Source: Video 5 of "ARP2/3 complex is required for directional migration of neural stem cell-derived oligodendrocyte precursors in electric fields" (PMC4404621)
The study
The authors derive neural stem cells from embryonic mouse brains, differentiate them into oligodendrocyte precursor cells (OPCs) grown as floating clusters called oligospheres, and film cells migrating out of attached oligospheres with or without a steady direct-current electric field. They compare wild-type (ARPC2+/+) cells with cells lacking ARPC2, a component of the actin-nucleating ARP2/3 complex.

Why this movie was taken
It is the ARPC2−/− (nestin-Cre conditional knockout) sample with the field on; companion movies show the knockout without field and wild-type with and without field. Single panel, transmitted-light time-lapse, no fluorescent marker. The oligosphere sits on poly-DL-ornithine and laminin in a glass chamber. The text gives 200 mV/mm for this movie. Images were taken every 5 min for 2 h (24 frames in the file). No clock, scale bar or field direction is visible in the first and last frames, so which side faces the cathode is unsure.

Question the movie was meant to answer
How do ARPC2−/− cells around an oligosphere move and orient during exposure to an electric field, and is there any preferred direction?

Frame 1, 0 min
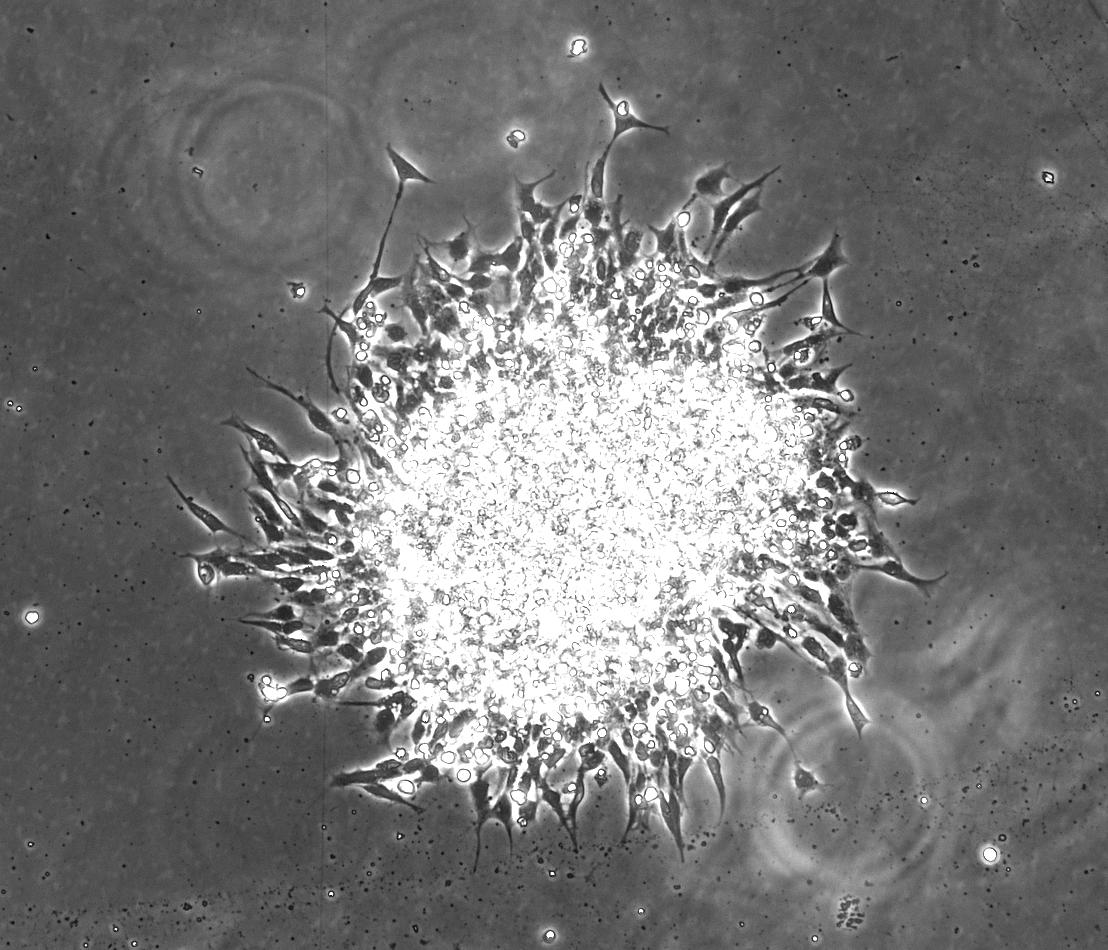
The oligosphere is a cluster of OPCs that has attached to laminin and begun releasing cells onto it. Its core is still a thick, many-layered mass, too bright in phase contrast to resolve single cells, while the rim has thinned into spread cells that can be followed individually. OPCs normally migrate by extending a leading process, gripping laminin through integrins, and pulling the cell body forward. ARP2/3 builds the branched actin that drives broad lamellipodia; without ARPC2, protrusion probably leans more on unbranched filaments made by formins and on myosin contraction. In other work, many neural progenitors and OPCs steer toward the cathode in a steady field, so the test is whether these knockout cells can still bias their movement.

At the start, the rim cells are already polarised, mostly spindle-shaped with tapered processes pointing away from the core, so loss of ARPC2 has not prevented attachment, elongation or early outgrowth. A few leaders reach furthest, some three-pointed and still tethered by long thin processes. Rounded, refractile cells among them may be weakly attached, dividing or dying. The outgrowth surrounds the whole sphere without a clear favoured side, as expected from radial dispersal. One frame cannot show migration or a field response, but it provides the baseline.

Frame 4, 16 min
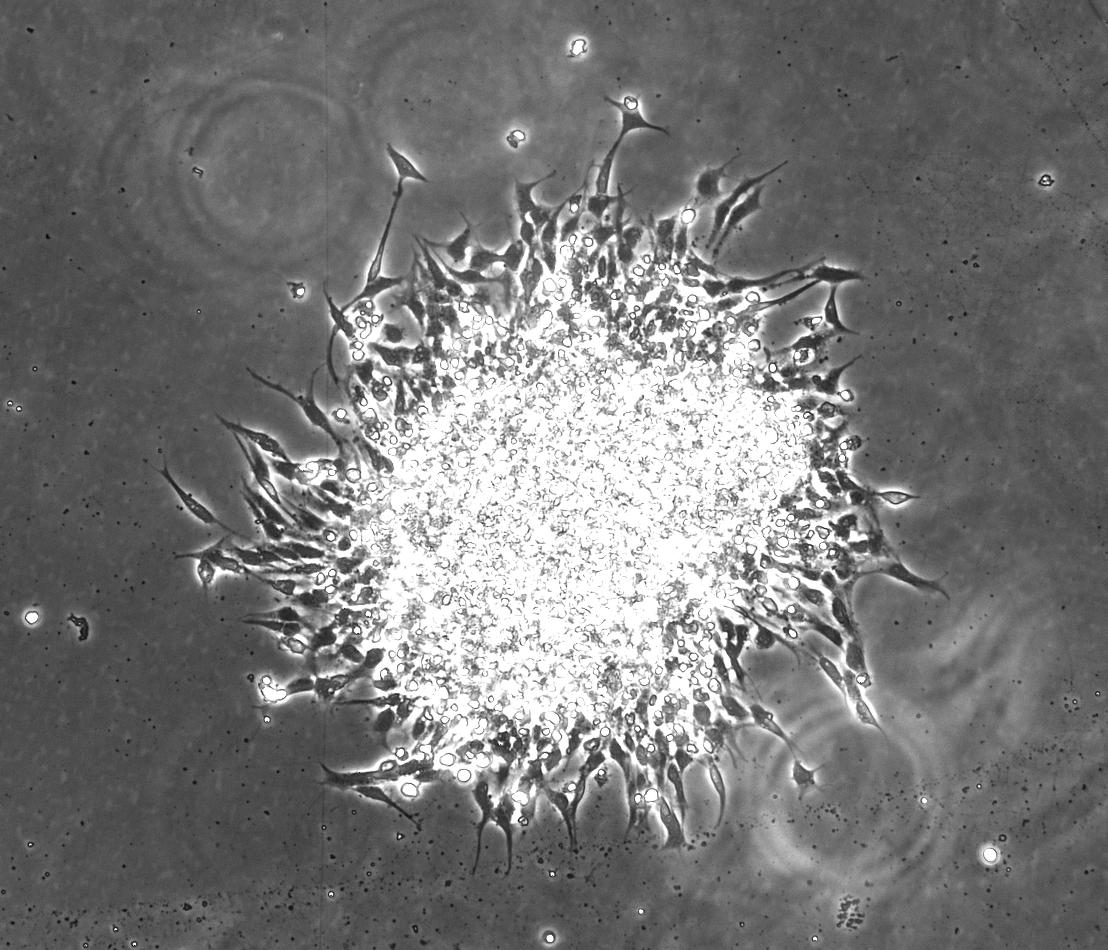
The OPCs are remodelling their processes faster than they move their cell bodies, which suits cells whose fronts probe the laminin before they commit to travel. The clearest change is in a leader on the upper-right rim: between 5 and 10 min it loses its upward-pointing process and becomes a spindle aimed outward to the right. In the lower-right outgrowth, a leader's tip advances a short way, while a cell on the lower rim draws in its long tip and leaves a blunt foot. The top leader's upper process shortens. On the left, a spindle cell shifts slightly outward.

Protrusion and retraction are therefore still possible without ARPC2, probably through formin-built filaments, myosin contraction and turnover of laminin adhesions; whether they run at normal speed cannot be told from the knockout alone. The far upper-left leader slims but hardly advances, so changing shape does not guarantee travel. Tips extend on opposite sides of the sphere, with no shared direction yet. Sixteen minutes is too short to rule out a slow field response.

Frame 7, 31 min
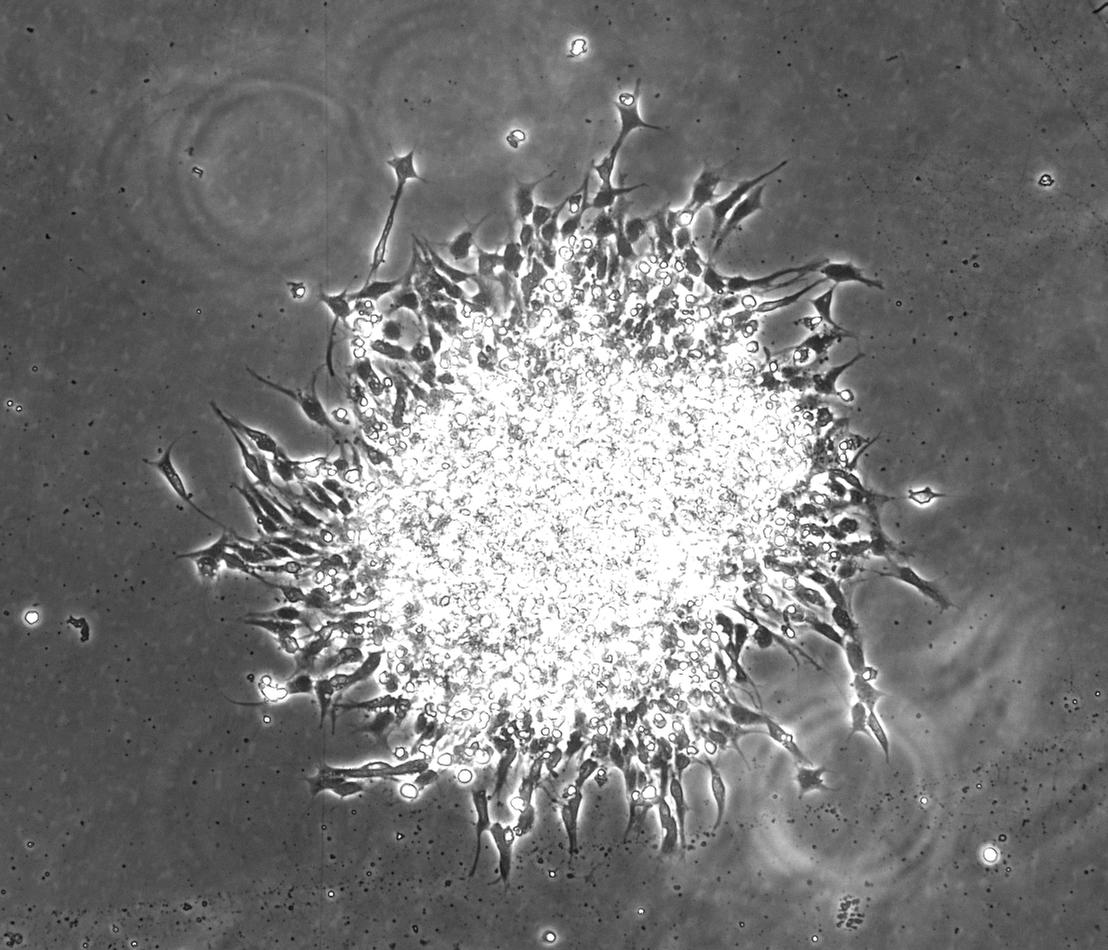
The OPCs are now moving their cell bodies as well as their processes, completing the extend, grip and pull cycle without ARPC2. The clearest case is the spindle leader on the right: it stretches outward, loses its visible link to the rim and, by 31 min, has shortened into a compact, bright body with short spikes. Probably its rear adhesions gave way and myosin contraction pulled the cell together, although weakening attachment could also round it up.

The upper-right leader pushes its tip outward and its body follows, as do cells in the lower-right and lower outgrowths. At lower left, a cell withdraws its long downward process by 26 min and gathers beside its neighbour's outer tip. The upper-left leader becomes multi-pointed yet stays tethered and barely advances, and the left spindle moves outward with a newly forked tip, so cells can still form and reselect protrusions.

Advances on opposite sides still look radial, with no evident shared turn; a weak field bias would need tracking to detect.

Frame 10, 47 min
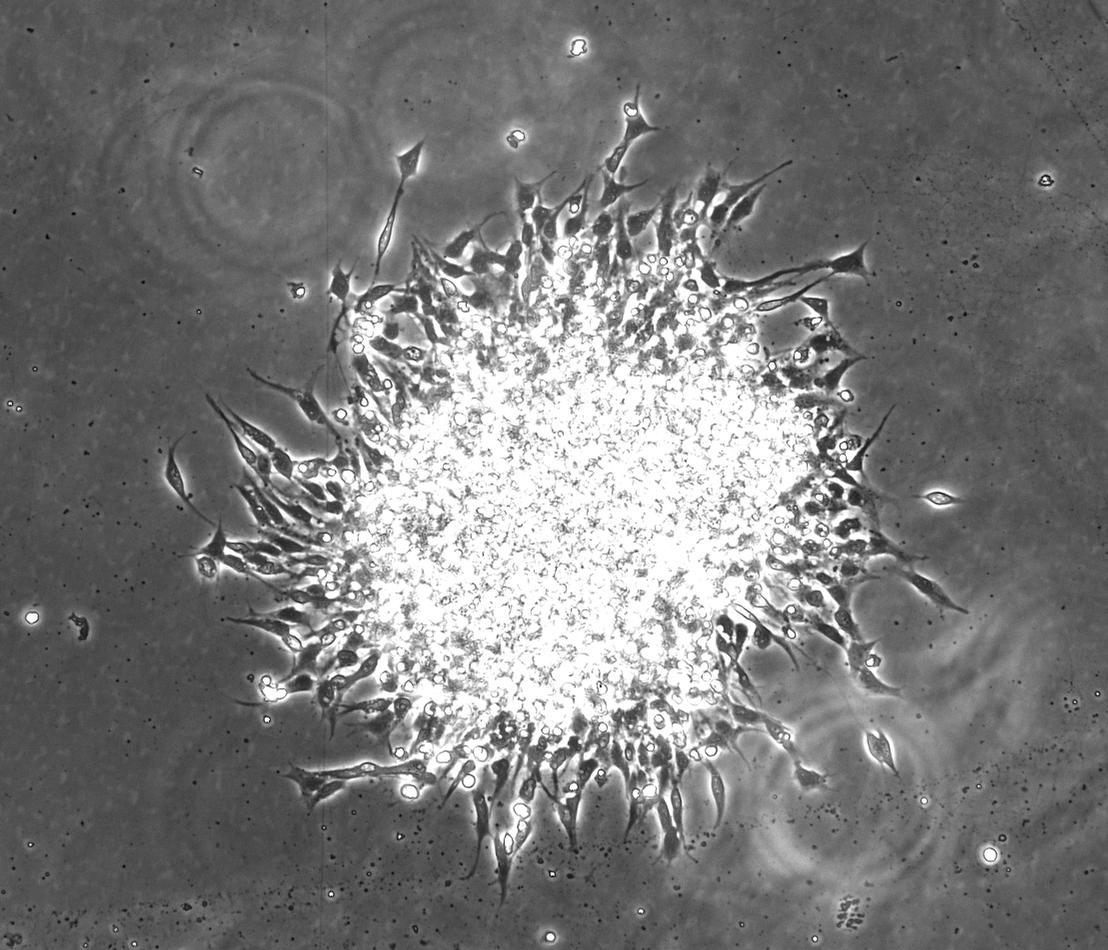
The OPCs are starting to break free of the outgrowth, which requires rear adhesions to let go as well as front ones to grip. The outermost cells of the lower-right chain, probably a closely apposed pair, are still linked at 37 min, separate by 42 min and then sit beyond the rim as a compact spindle; the cell left behind points a process outward to the right. The leader that contracted on the right re-elongates into a smooth spindle by 37 min, having shifted outward, then nearly stalls. Its recovery favours contraction after release over dying.

Without ARPC2, the cells also still switch fronts. The left spindle replaces its fork with one curved tip, the upper-left leader gathers its points into a single tip, and the upper-right leader broadens and turns upward. A right-rim cell extends a process up and outward, but tips along the bottom still lengthen downward. The upward turns are therefore only a hint, and dispersal remains largely radial.

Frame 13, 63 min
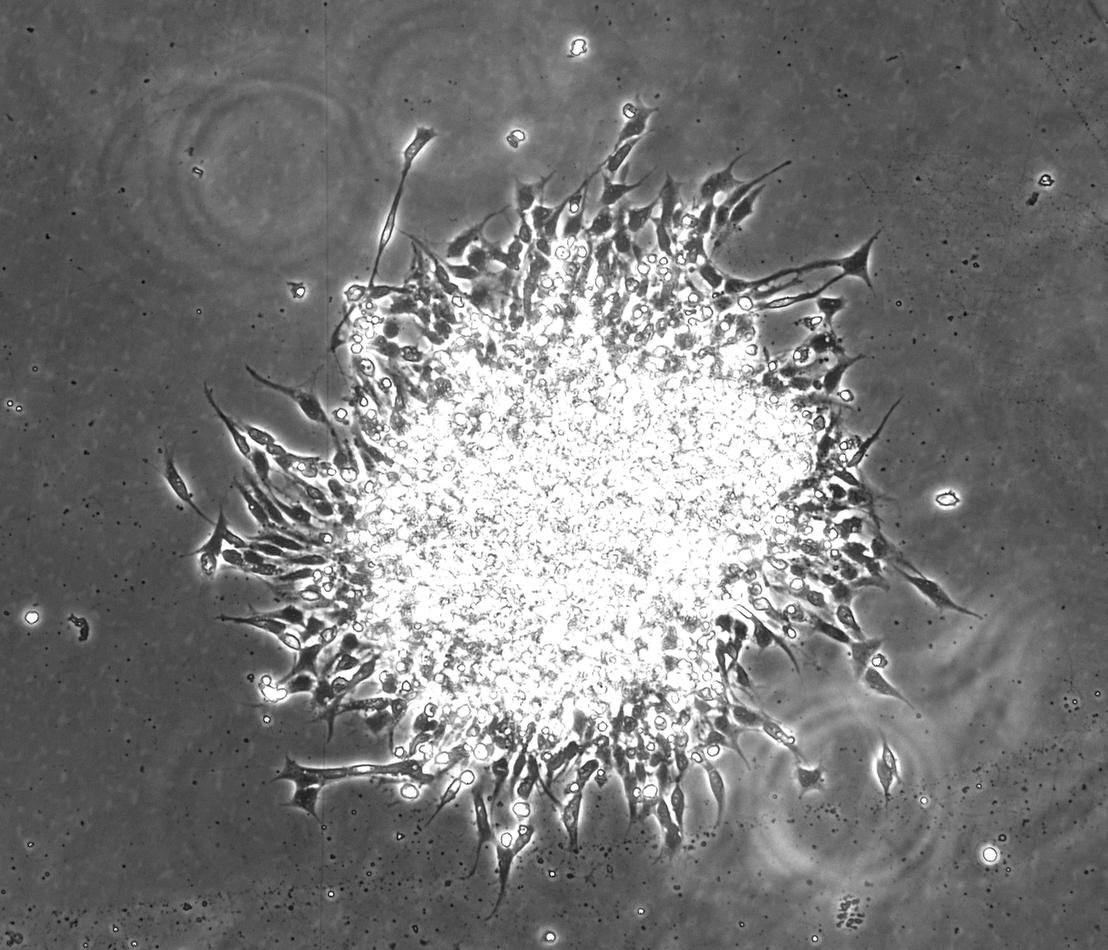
The ARPC2-null OPCs keep cycling between extension, contraction and re-aiming, so front selection and rear contraction still work, but they do not combine into a shared heading. The detached right-hand cell, still a spindle, slips about a third of its length back toward the sphere at 52 min, recovers that ground by 57 min, and by 63 min is a compact, bright body slightly farther out. Its direction of travel can therefore reverse within one 5 min step; the shortening probably reflects myosin contraction as adhesions let go, though weak attachment is possible.

The upper-left leader narrows and finally advances up and to the right, still on a long tether. A second spindle-shaped body, which emerged at the tether's base earlier, has climbed well up it by 63 min, so the leader's trailing process probably serves as a track for a follower cell. A pointed cell near the base rounds up by 57 min, perhaps from lost adhesion. The upper-right leader pulls out opposing upper and lower points, gaining little ground, while the left spindle straightens and stalls.

Lower-right leaders advance outward, one lower-left cell re-extends downward, and the bottom leader's tip lengthens down and left. These opposing movements weaken the earlier hint of upward turning.

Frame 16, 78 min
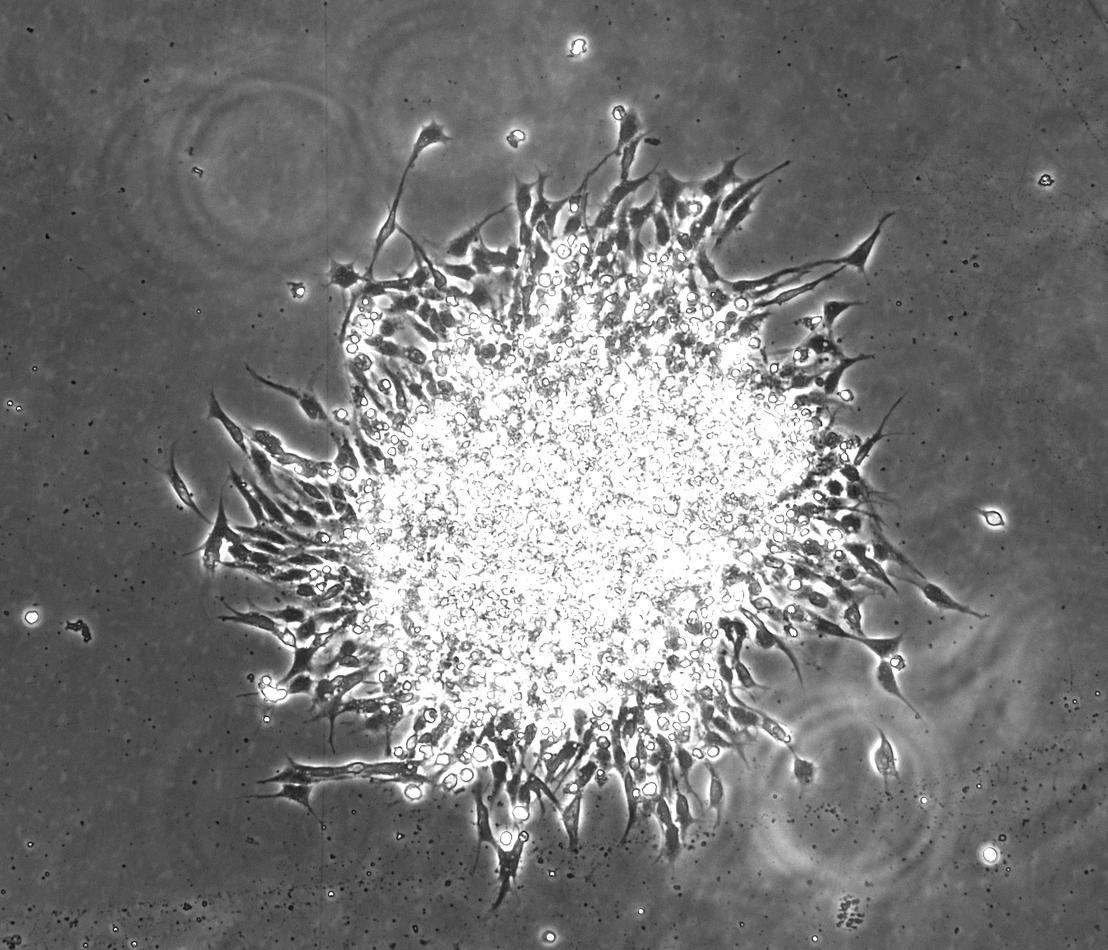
The detached ARPC2-null cell is moving in a pulse, with a quick stretch followed by a contraction that secures the ground gained. It flattens into a spindle by 68 min, lengthens outward at 73 min, and is compact and bright again by 78 min. Its centre shifts by only about a tenth of a cell length per frame while it stretches, then by roughly a full cell length as it contracts. Repeated net travel argues against dying; probably its front adhesions hold while myosin pulls in a releasing rear.

Adhesion loss also looks reversible at the upper-left tether's base, where the cell that rounded earlier re-spreads into a many-pointed star. Fronts are still being chosen: the upper-right leader shrinks its lower point and pushes one tip up and outward, the upper-left leader spreads a multi-pointed tip that bends rightward, and the top leader gives up its fork for a blunt head.

The lower-left pair meanwhile sends new processes leftward, and the far-left spindle barely moves. Cells on opposite sides still head outward, so no common field-directed heading is visible.

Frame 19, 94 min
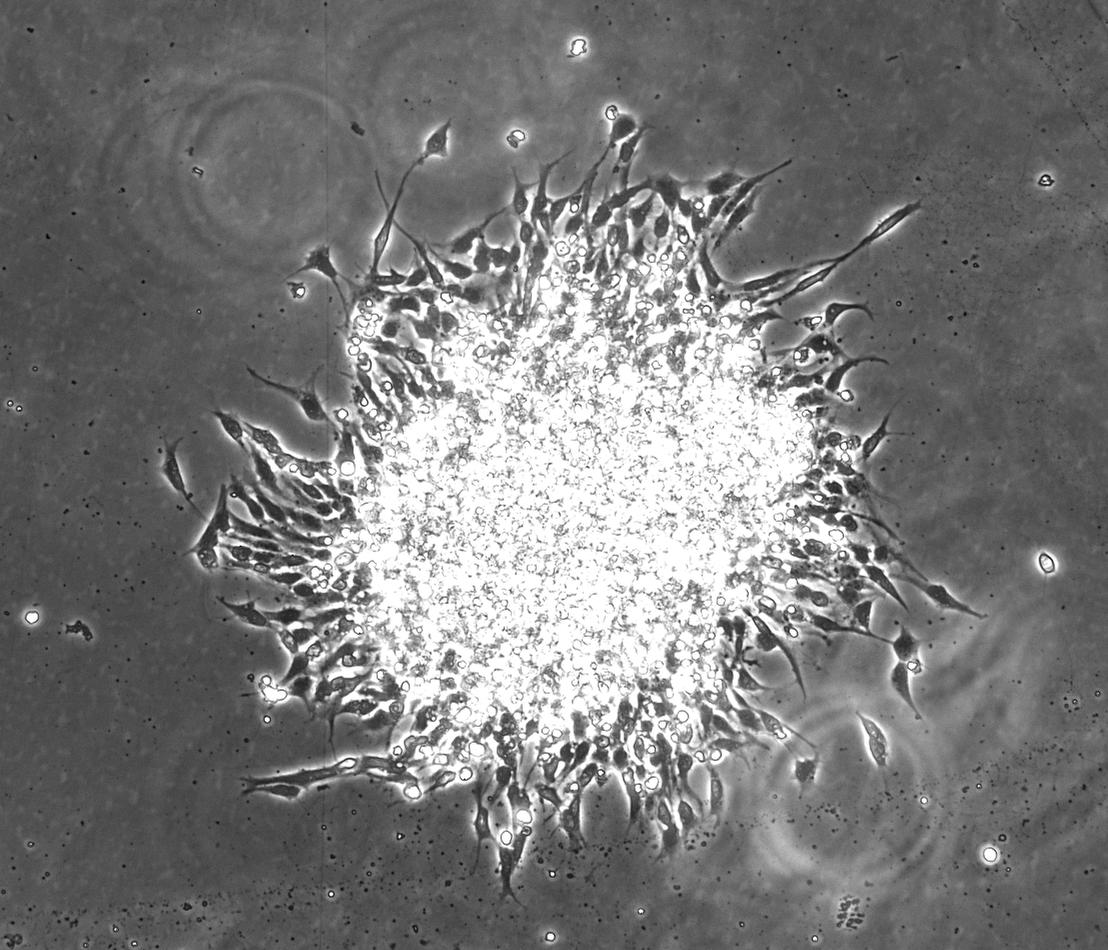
The detached ARPC2-null cell can also travel while compact. It covers about two body lengths outward and downward between 78 and 94 min without visibly stretching into a long spindle, only shifting its small points, so a long stretch is not needed for each advance; weak adhesion and rapid contraction may suffice, though brief elongation between frames remains possible. Loose particles in the medium drift leftward over the same minutes, opposite to this cell, so passive drift is unlikely.

Attached cells still resolve competing fronts. The upper-right leader loses its triangular shape by 83 min and advances as a straight spindle up and outward, still trailing a process. Below it on the right rim, two cells lengthen processes outward that curve downward at their ends, and a third, still holding an upright process, sprouts a second one to the right. At the upper-left tether's base, the re-spread star moves up and left, so its recovery was functional, while a neighbouring cell's process crosses the tether and grows beyond it.

Headings remain mixed: the lower-left pair draws together and extends leftward, the bottom leader's tip retracts, and the free lower-right spindle shifts slightly back toward the sphere. The right-rim processes could be a local response, but they also point radially outward, so no shared response to the field is evident.

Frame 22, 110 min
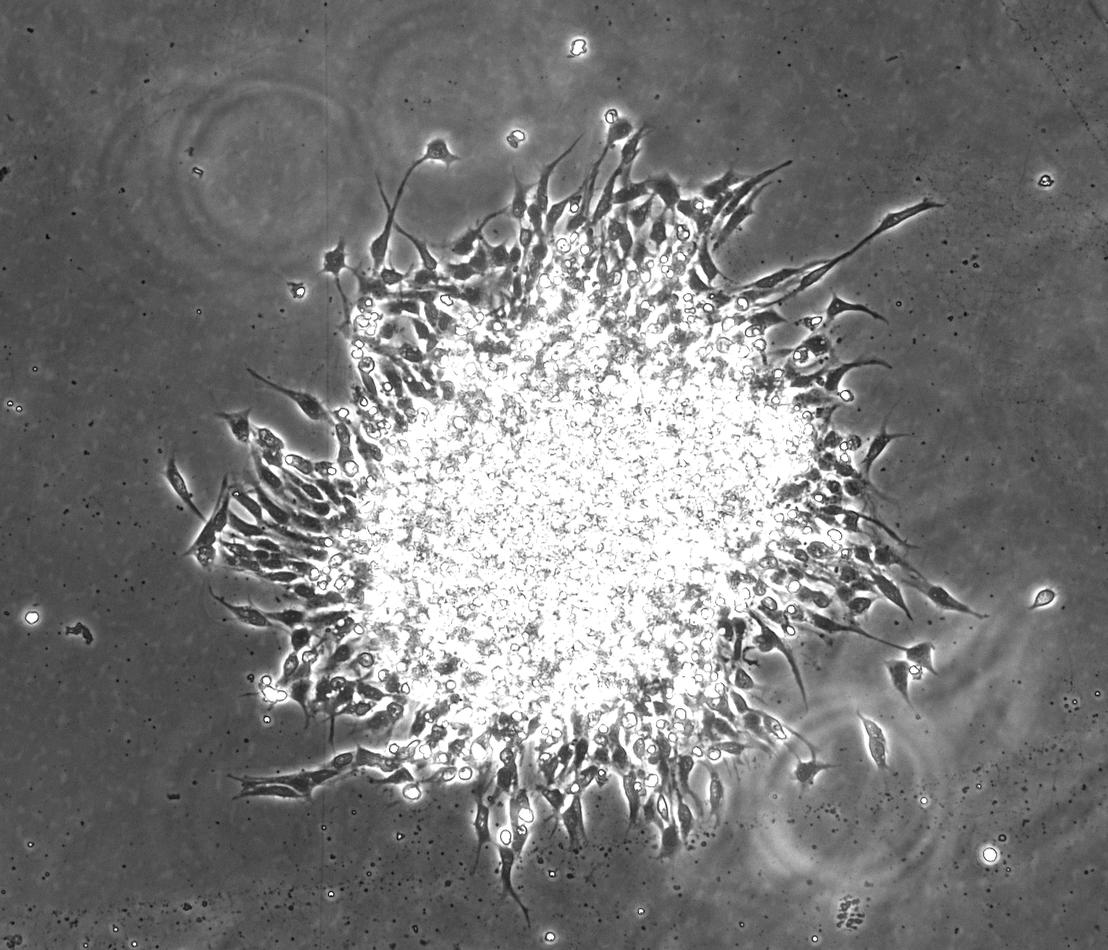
The ARPC2-null OPCs are still choosing new fronts as the recording nears its end, so motility persists while heading drifts. The upper-left leader gives up its upward point and spreads a triangular front aimed rightward without gaining ground, and the star at its tether's base swings from left-pointing to upright, its body shifting right. The upper-right leader advances its tip outward.

The detached right-hand cell slows and turns downward, flattens into a spindle at 104 min, then re-compacts slightly nearer the sphere. This supports a flatten-and-contract cycle, probably with whichever end grips better deciding the direction of travel. A floating particle sweeps leftward far faster than this cell moves, which weakens passive drift as the explanation.

The bottom leader re-extends its tip downward, reversing its earlier retraction, and the lower-left pair lengthens leftward. A few rightward turns are therefore balanced by opposing growth, and no shared field heading is evident by eye.

